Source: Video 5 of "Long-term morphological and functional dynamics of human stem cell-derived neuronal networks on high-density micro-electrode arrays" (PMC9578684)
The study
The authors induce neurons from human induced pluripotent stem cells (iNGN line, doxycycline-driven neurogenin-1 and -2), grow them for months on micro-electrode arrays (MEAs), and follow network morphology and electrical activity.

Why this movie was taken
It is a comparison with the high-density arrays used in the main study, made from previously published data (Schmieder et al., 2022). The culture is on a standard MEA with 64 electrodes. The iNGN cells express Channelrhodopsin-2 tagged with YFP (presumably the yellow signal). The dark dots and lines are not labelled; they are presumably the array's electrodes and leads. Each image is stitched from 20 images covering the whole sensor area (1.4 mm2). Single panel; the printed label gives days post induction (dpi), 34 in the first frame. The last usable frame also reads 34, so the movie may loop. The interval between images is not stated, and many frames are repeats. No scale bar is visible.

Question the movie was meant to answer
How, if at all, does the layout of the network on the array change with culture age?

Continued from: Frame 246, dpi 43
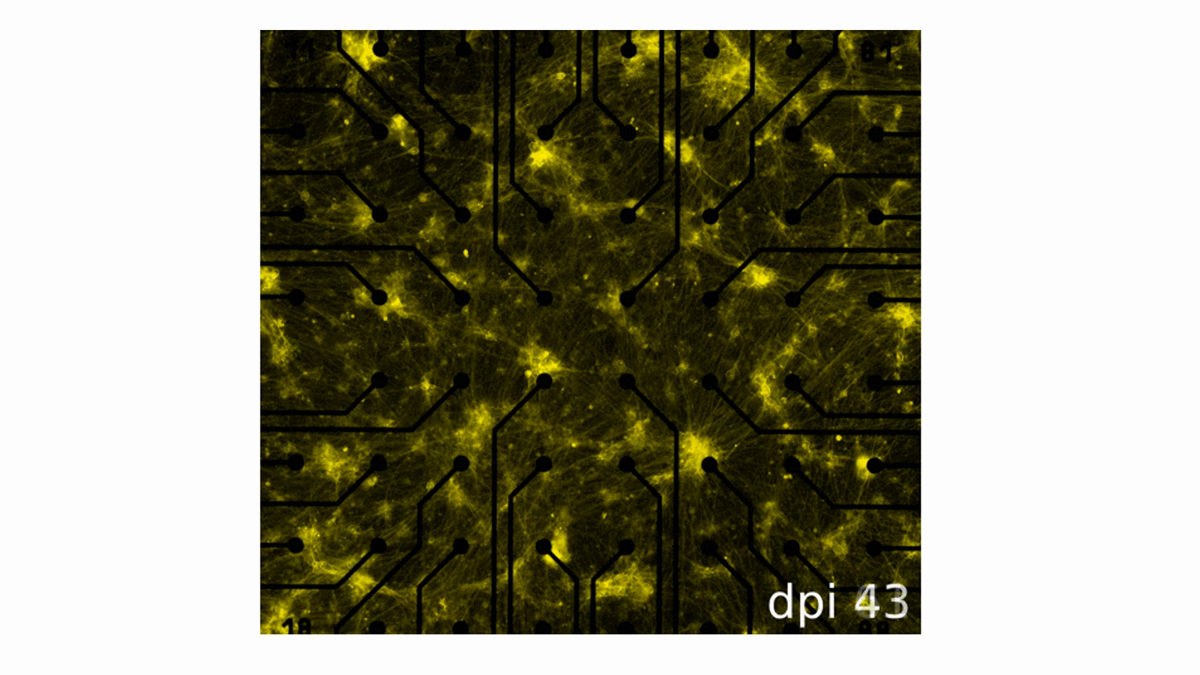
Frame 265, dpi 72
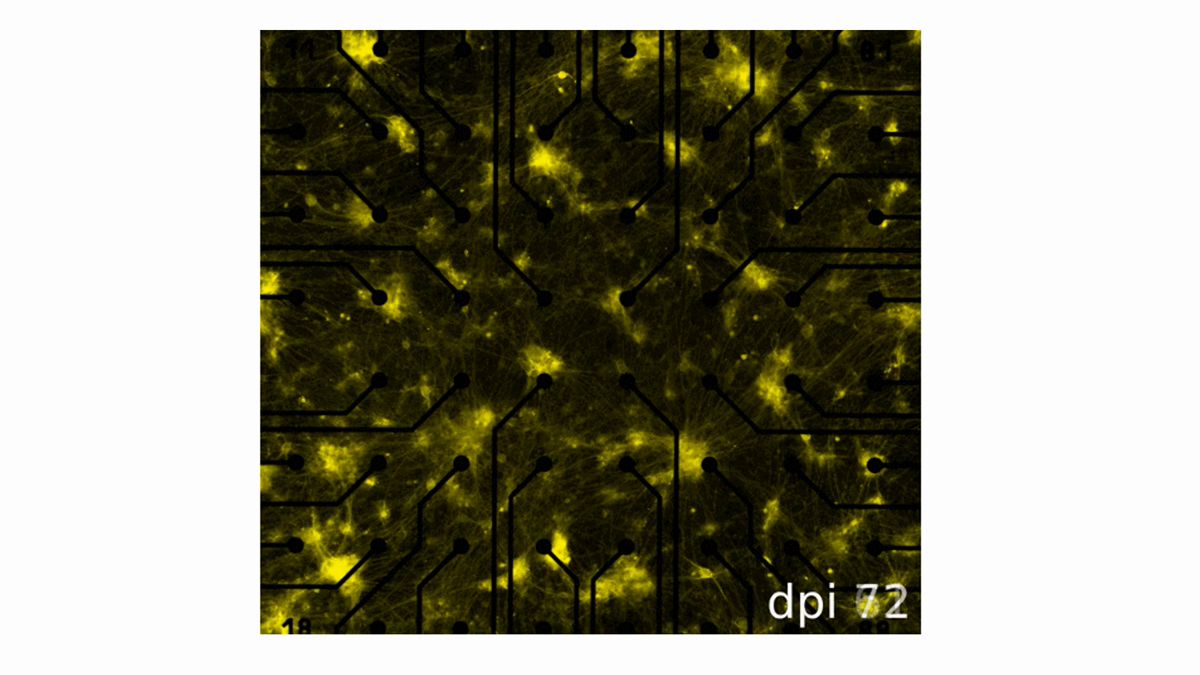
Between dpi 43 and 61 the neurons finish the larger part of their regrouping, after a first step of similar size before dpi 43, and by dpi 72 the large clusters mostly hold position while a few smaller ones still gain signal. The dense lower-left cluster stays put after dpi 61, with its satellites still tethered by straight processes. By contrast, the second cluster beside the lower central electrode, faint at dpi 43 and distinct by dpi 61, is about a third brighter at dpi 72. A small group strung between straight processes near the lower electrodes also strengthens. The streak-like group beside an electrode in the sparse centre gains nothing.

The established clusters next to the growing one change by less than a tenth, so a brighter or more contrasted image cannot explain these gains. Probably a few remaining somata are still joining, although local stacking or higher Channelrhodopsin-2–YFP expression could contribute. Large-scale fusion inside the array has therefore nearly stopped by dpi 61, but small clusters apparently keep growing. The image still blends neighbouring recordings, so the exact timing of that growth is uncertain.

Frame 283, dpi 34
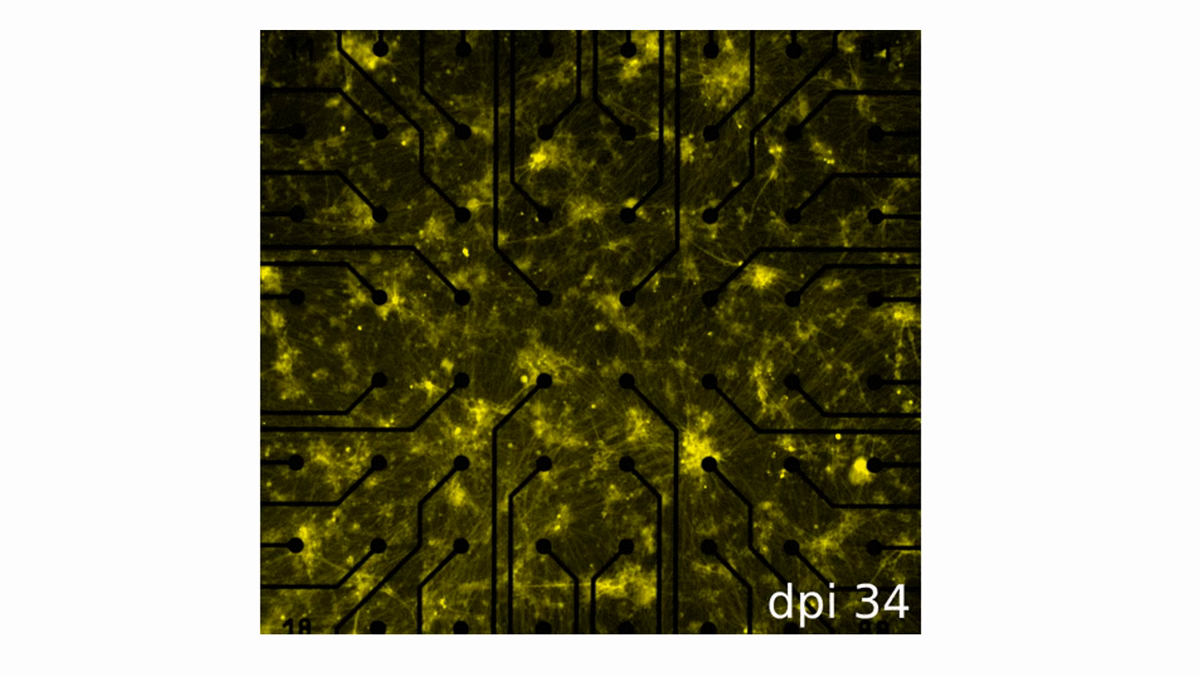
The neurons largely keep their clustered layout from dpi 72 into dpi 80. The small clusters that were still gaining signal at dpi 72, the second one beside the lower central electrode and the group strung between straight processes near the lower electrodes, hold their size and place. The new cluster at the array's left edge stays too. Late recruitment therefore seems to have slowed, probably because few unattached somata remain.

The return to dpi 34 is the loop, and the contrast clarifies the spoked cluster. At dpi 34 a granular patch lies across the lead from it; by dpi 72–80 that patch has become elongated streams converging on the cluster, while a broad fan of straight neurites reaches toward the sparse centre. The streams lie about 30 µm lower than the patch did, level with the cluster, and the cluster's own centre has slid about 25 µm toward the lead between them. The two groups were probably drawn together along shared neurites without fully fusing, although local loss and regrowth of processes cannot be excluded.

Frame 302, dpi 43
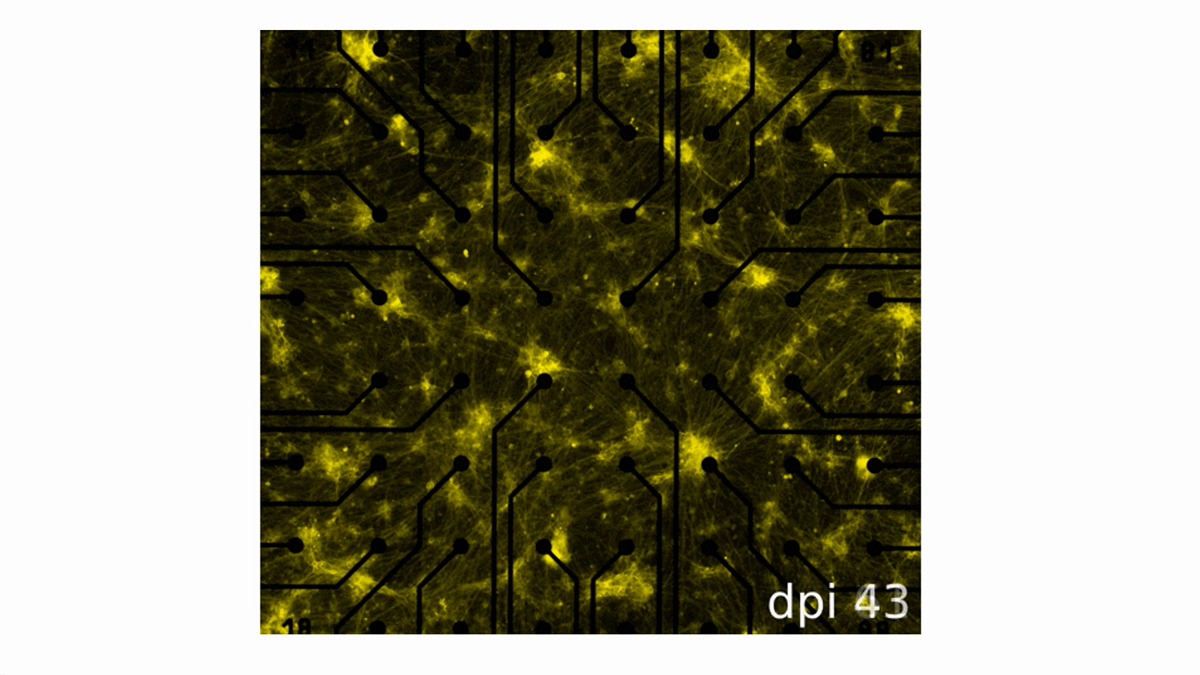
Between dpi 34 and 43 the neurons both condense existing patches and gather at new sites. At the upper left, a compact cluster appears beside a lead where dpi 34 showed only scattered signal, and the patch by the top-edge electrode grows denser. Farther down the left side, loose granular groups become one tighter patch.

The granular patch across the lead from the spoked cluster has already shrunk to a small core with faint streaks, so its reorganisation starts by dpi 43. Its cells may be moving along shared neurites, but death or loss of Channelrhodopsin-2–YFP would look similar.

By contrast, two tiny compact bodies, one in the left-centre and one above the right-hand electrode, stay in place while patches around them reorganise. They are probably dead cells or debris stuck to the substrate, without neurites to pull them.

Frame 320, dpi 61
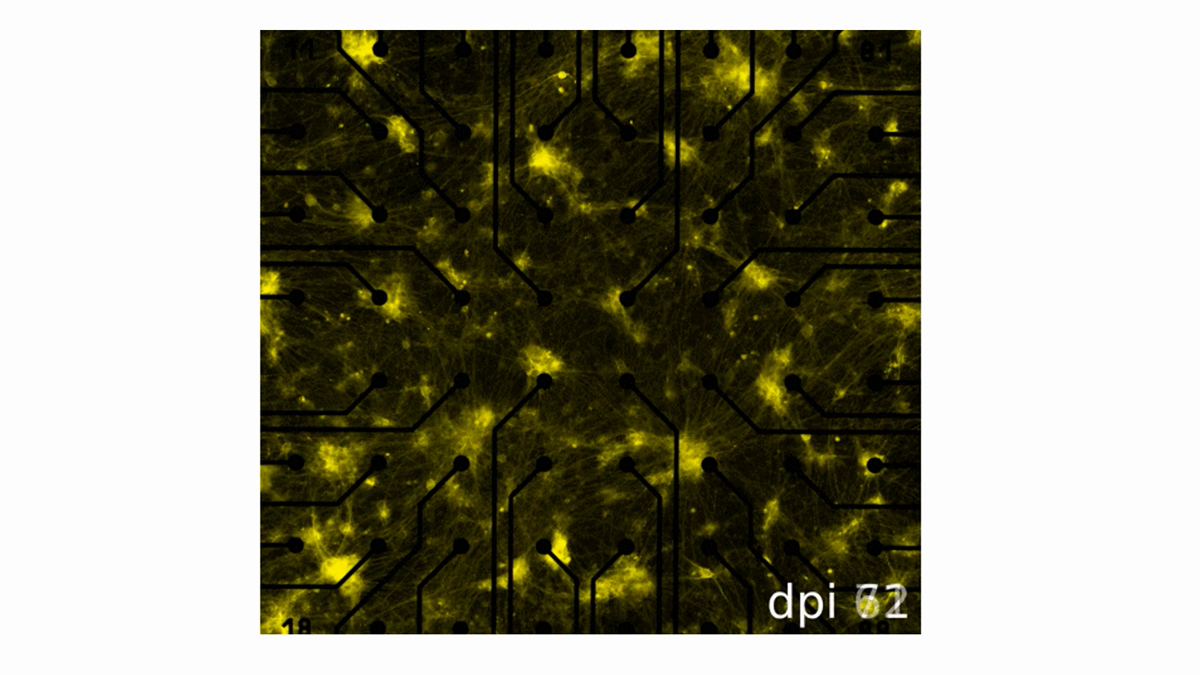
Between dpi 43 and 61 the neurons regroup on a small scale too, not only by fusing large patches. At left of centre, a faint, scattered group beside a lead draws into a brighter, compact patch. Closer to the array's centre, a tiny group stays separate and looks star-shaped, with short processes reaching in several directions. Such small groups probably persist because neurites anchor them on several sides, as proposed for the larger clusters.

The two tiny compact bodies I followed earlier stay exactly where they were but differ in fate. The left-centre one has shrunk and dimmed by dpi 61, whereas the one above the right-hand electrode is still distinct and starts to fade only as dpi 72 blends in. Fading without migration supports dead cells or debris slowly breaking down or washing away. Meanwhile, two bright, rounded bodies stand out near the top centre, one of them already brightening at dpi 43; they are possibly tight aggregates or single cells rounding up. Little else shifts as dpi 72 blends in.

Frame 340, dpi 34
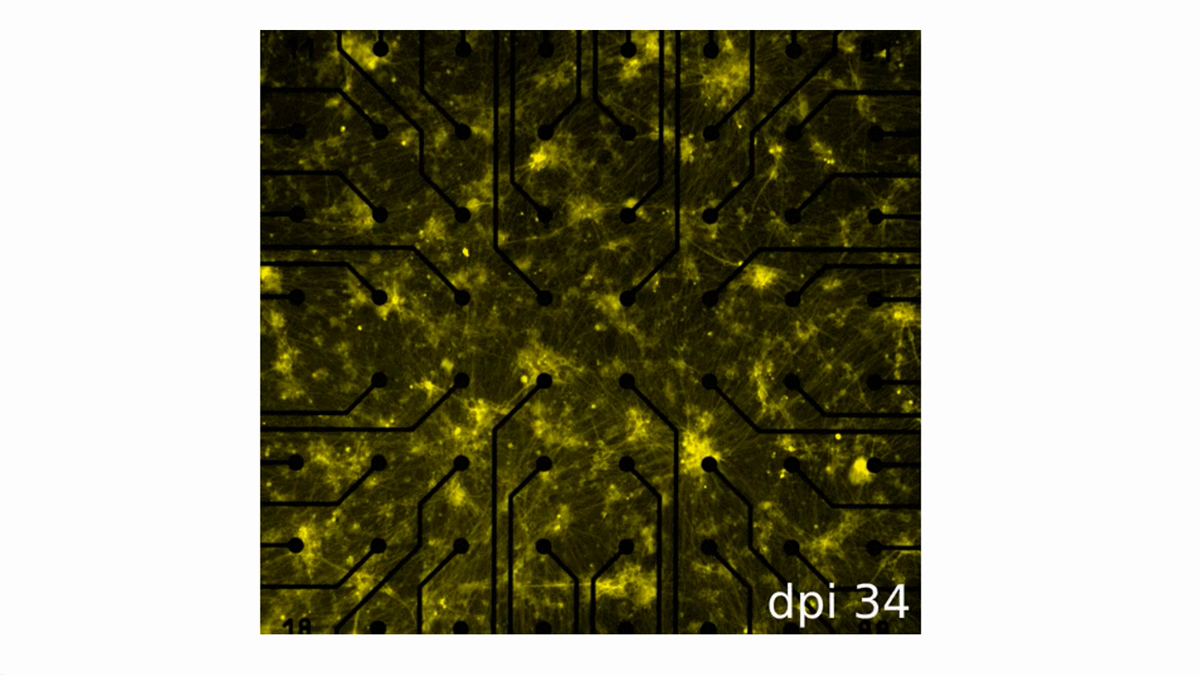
The neurons keep their regrouped layout from dpi 61 to 72 and into dpi 80, when the large clusters and their fans of neurites stay in place; the return to dpi 34 is another loop. Small-scale condensation outlasts large-scale fusion: the loose group near the lower-right electrodes, still diffuse at dpi 61, gathers into a more compact, brighter patch by dpi 72 and keeps it. The neighbourhood that lagged at dpi 43 therefore seems to have followed the same course later, probably because sparse cells with few shared neurites generate less pull, though local Channelrhodopsin-2–YFP changes could contribute.

At the right edge, the upper part of a beaded column of signal clears between dpi 61 and 72, leaving a thin process above a compact, branched body, which brightens by dpi 80. The beads were probably cells or swellings along a neurite that were drawn into that body or lost. A tiny bright body also stands out near the arc's upper end by dpi 72, while the old one above the right-hand electrode fades. These may be rounded or fragmenting cells, which would mean that slow cell loss continues in a stable layout, but no death marker confirms this.

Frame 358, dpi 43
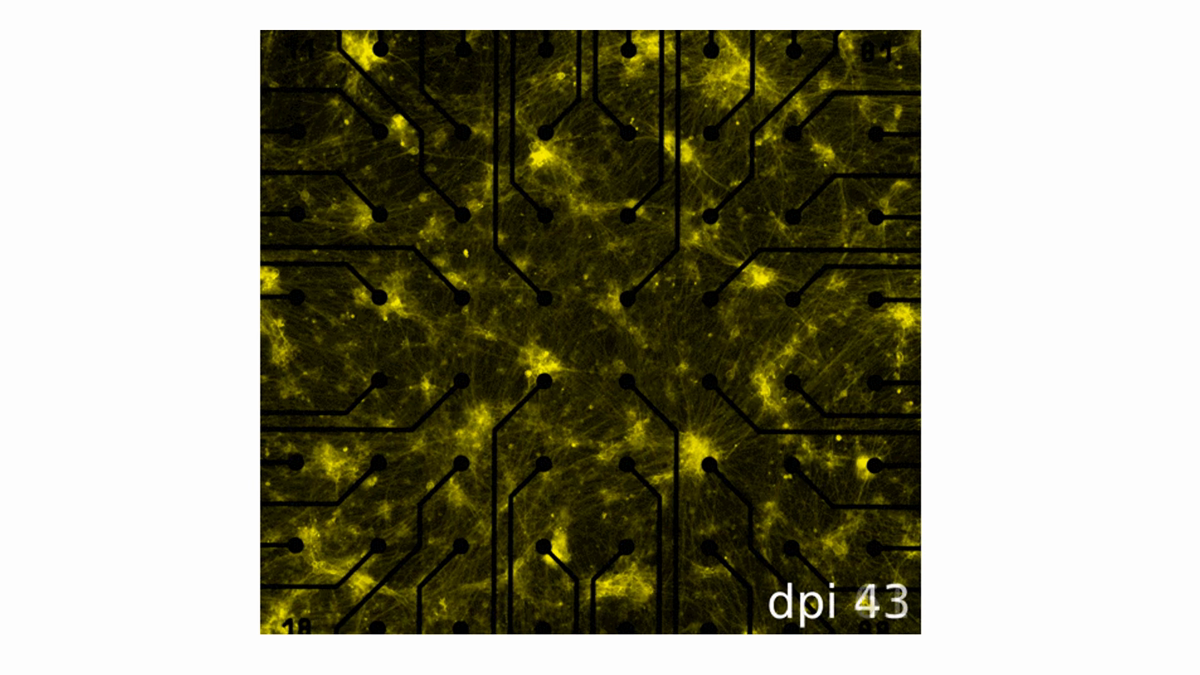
Between dpi 34 and 43 the neurons do not all gather into rounder clusters, and the pull of their neurites probably decides which shape a patch takes. Left of an electrode in the upper centre, a fairly compact patch loses its dense core and becomes a streak running toward that electrode. Tension mainly along one axis would draw somata out like this, although cell loss that exposes a neurite bundle would look similar. The broad patch near the top edge, right of centre, stays wide while its radiating fibres become clearer, as expected if neurites hold it from many sides. The central cluster, by contrast, tightens beside its electrode.

An elongated shape therefore need not be a fusion arrested late: patches can be drawn out, as here, or elongated from the outset, like the arc beside the spoked cluster. Below a lower-left electrode, a smaller patch fades with no clear destination, so some loss of cells or of Channelrhodopsin-2–YFP may accompany the regrouping.

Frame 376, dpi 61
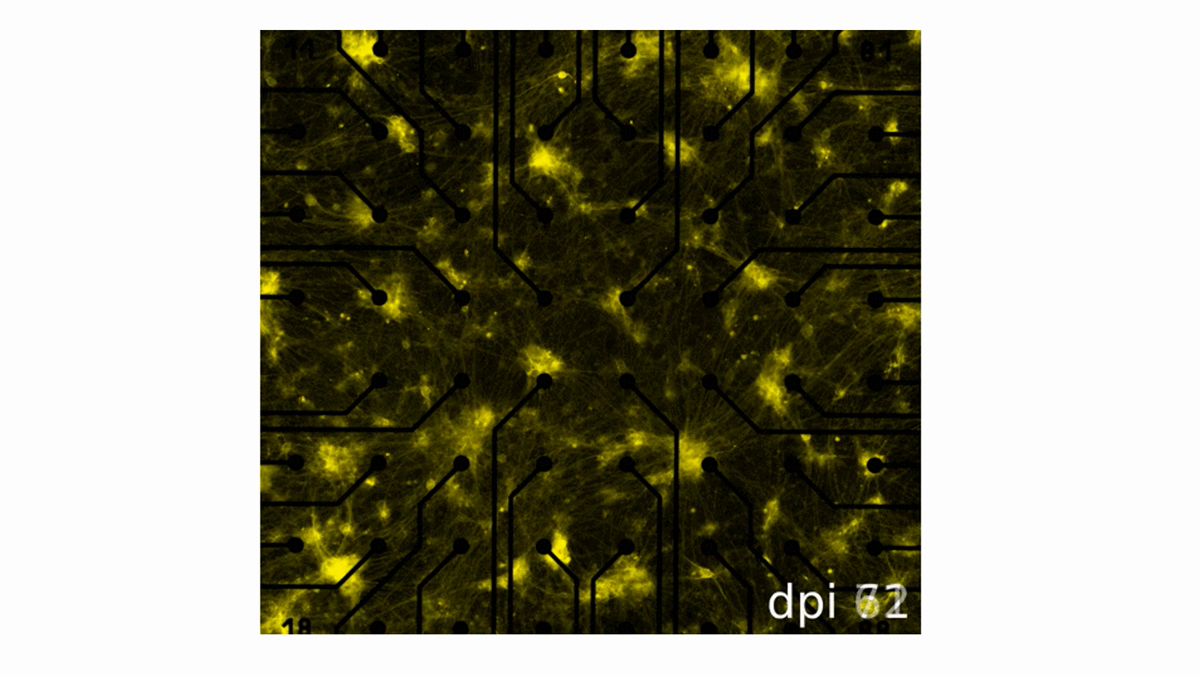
Between dpi 43 and 61 the neurons regroup without dragging every cluster along. At dpi 43 a stream of small patches and processes led into the upper-left side of the central cluster. By dpi 61 that stream has thinned to faint traces, yet the cluster keeps its place beside its electrode. Its somata may have joined the cluster, although death or loss of Channelrhodopsin-2–YFP would also thin the stream. Since the cluster stays put as this link weakens, grip on the substrate probably helps hold it, so the balanced neurite pull I proposed may not be the whole explanation.

Its neighbour just below and to the left behaves differently: its core becomes broad and hazy, while the central cluster remains granular and nearby fine neurites stay visible. That local contrast makes cell stacking or spreading more plausible than a uniform loss of focus, though tile-to-tile focus differences remain possible. Clusters therefore seem to mature along different paths, even side by side.

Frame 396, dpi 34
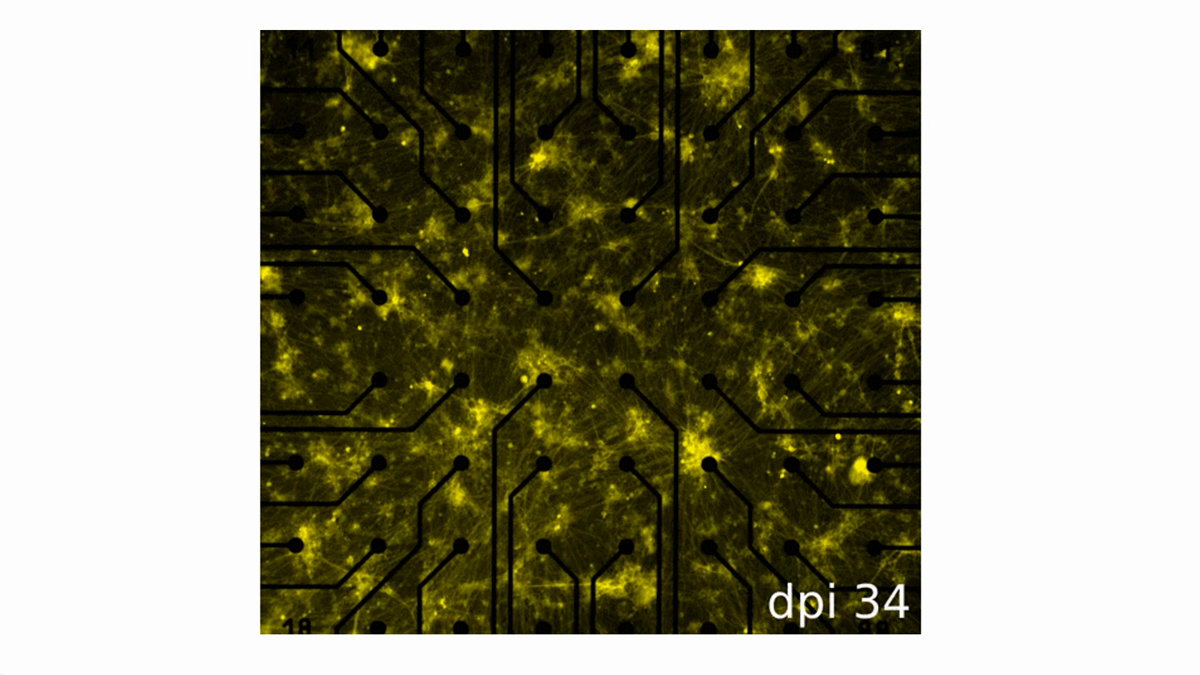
The neurons again hold their regrouped layout from dpi 61–72 into dpi 80, and the return to dpi 34 is the loop. The stable phase shows that the array's leads do not partition the network. Streams of neurites and small patches reach the spoked cluster from across the adjacent lead, and its fan continues beyond other leads with the same radial alignment. Neurites therefore probably cross the insulated surface freely, although the opaque metal hides the crossings themselves.

At dpi 34 the spoked cluster's core already lies between that lead and its electrode. It is still there at dpi 80, having slid only about 25 µm toward the lead, while the surrounding granular mesh gives way to straight fibres. A dense, early-established core probably acts as an anchor: many neurites pull on it from different directions, and adhesion to the substrate resists movement, so a net pull shifts it little. Its drift is away from the electrode, so the electrode is unlikely to be attracting the cells, although a local difference in the coating could still help to hold them.

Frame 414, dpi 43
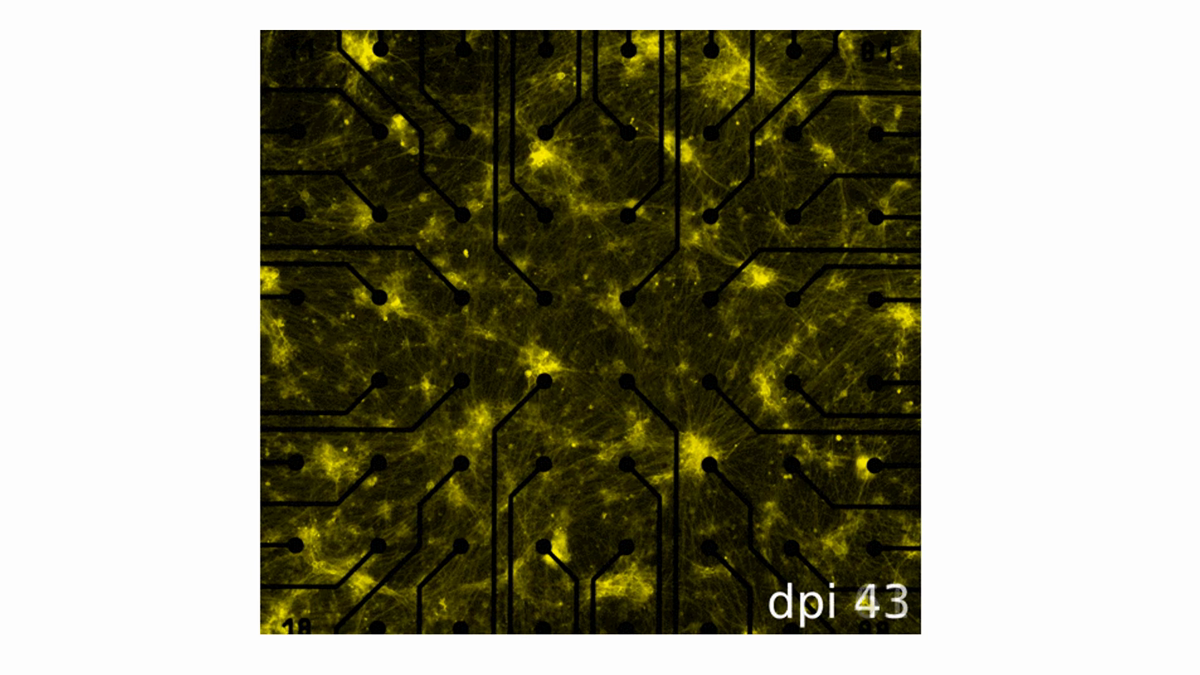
Between dpi 34 and 43 the neurons probably strengthen the links along which some groups later merge. At lower left, both patches that fuse by dpi 61 are already present at dpi 34, with only a thin, faint process between them; by dpi 43 this has become a bright, curved bridge. Neurites and somata probably gathered along that line before the patches closed in, although clearing of the surroundings would also make the link stand out.

Not every link leads to fusion. At upper right, a thin, straight process becomes clearer below a lead, ending in a small group that stays small. Just above it, a patch studded with bright bodies becomes more continuous and does not shift toward its fading neighbour, so it shows no sign of absorbing those cells.

The compact body at the right-hand electrode shows less visible area by dpi 43, and what remains lies closer to the metal. More of it may have slipped behind the electrode, but shrinkage or cell loss is equally possible, so my reading of it as a living aggregate pulled onto the electrode remains tentative.

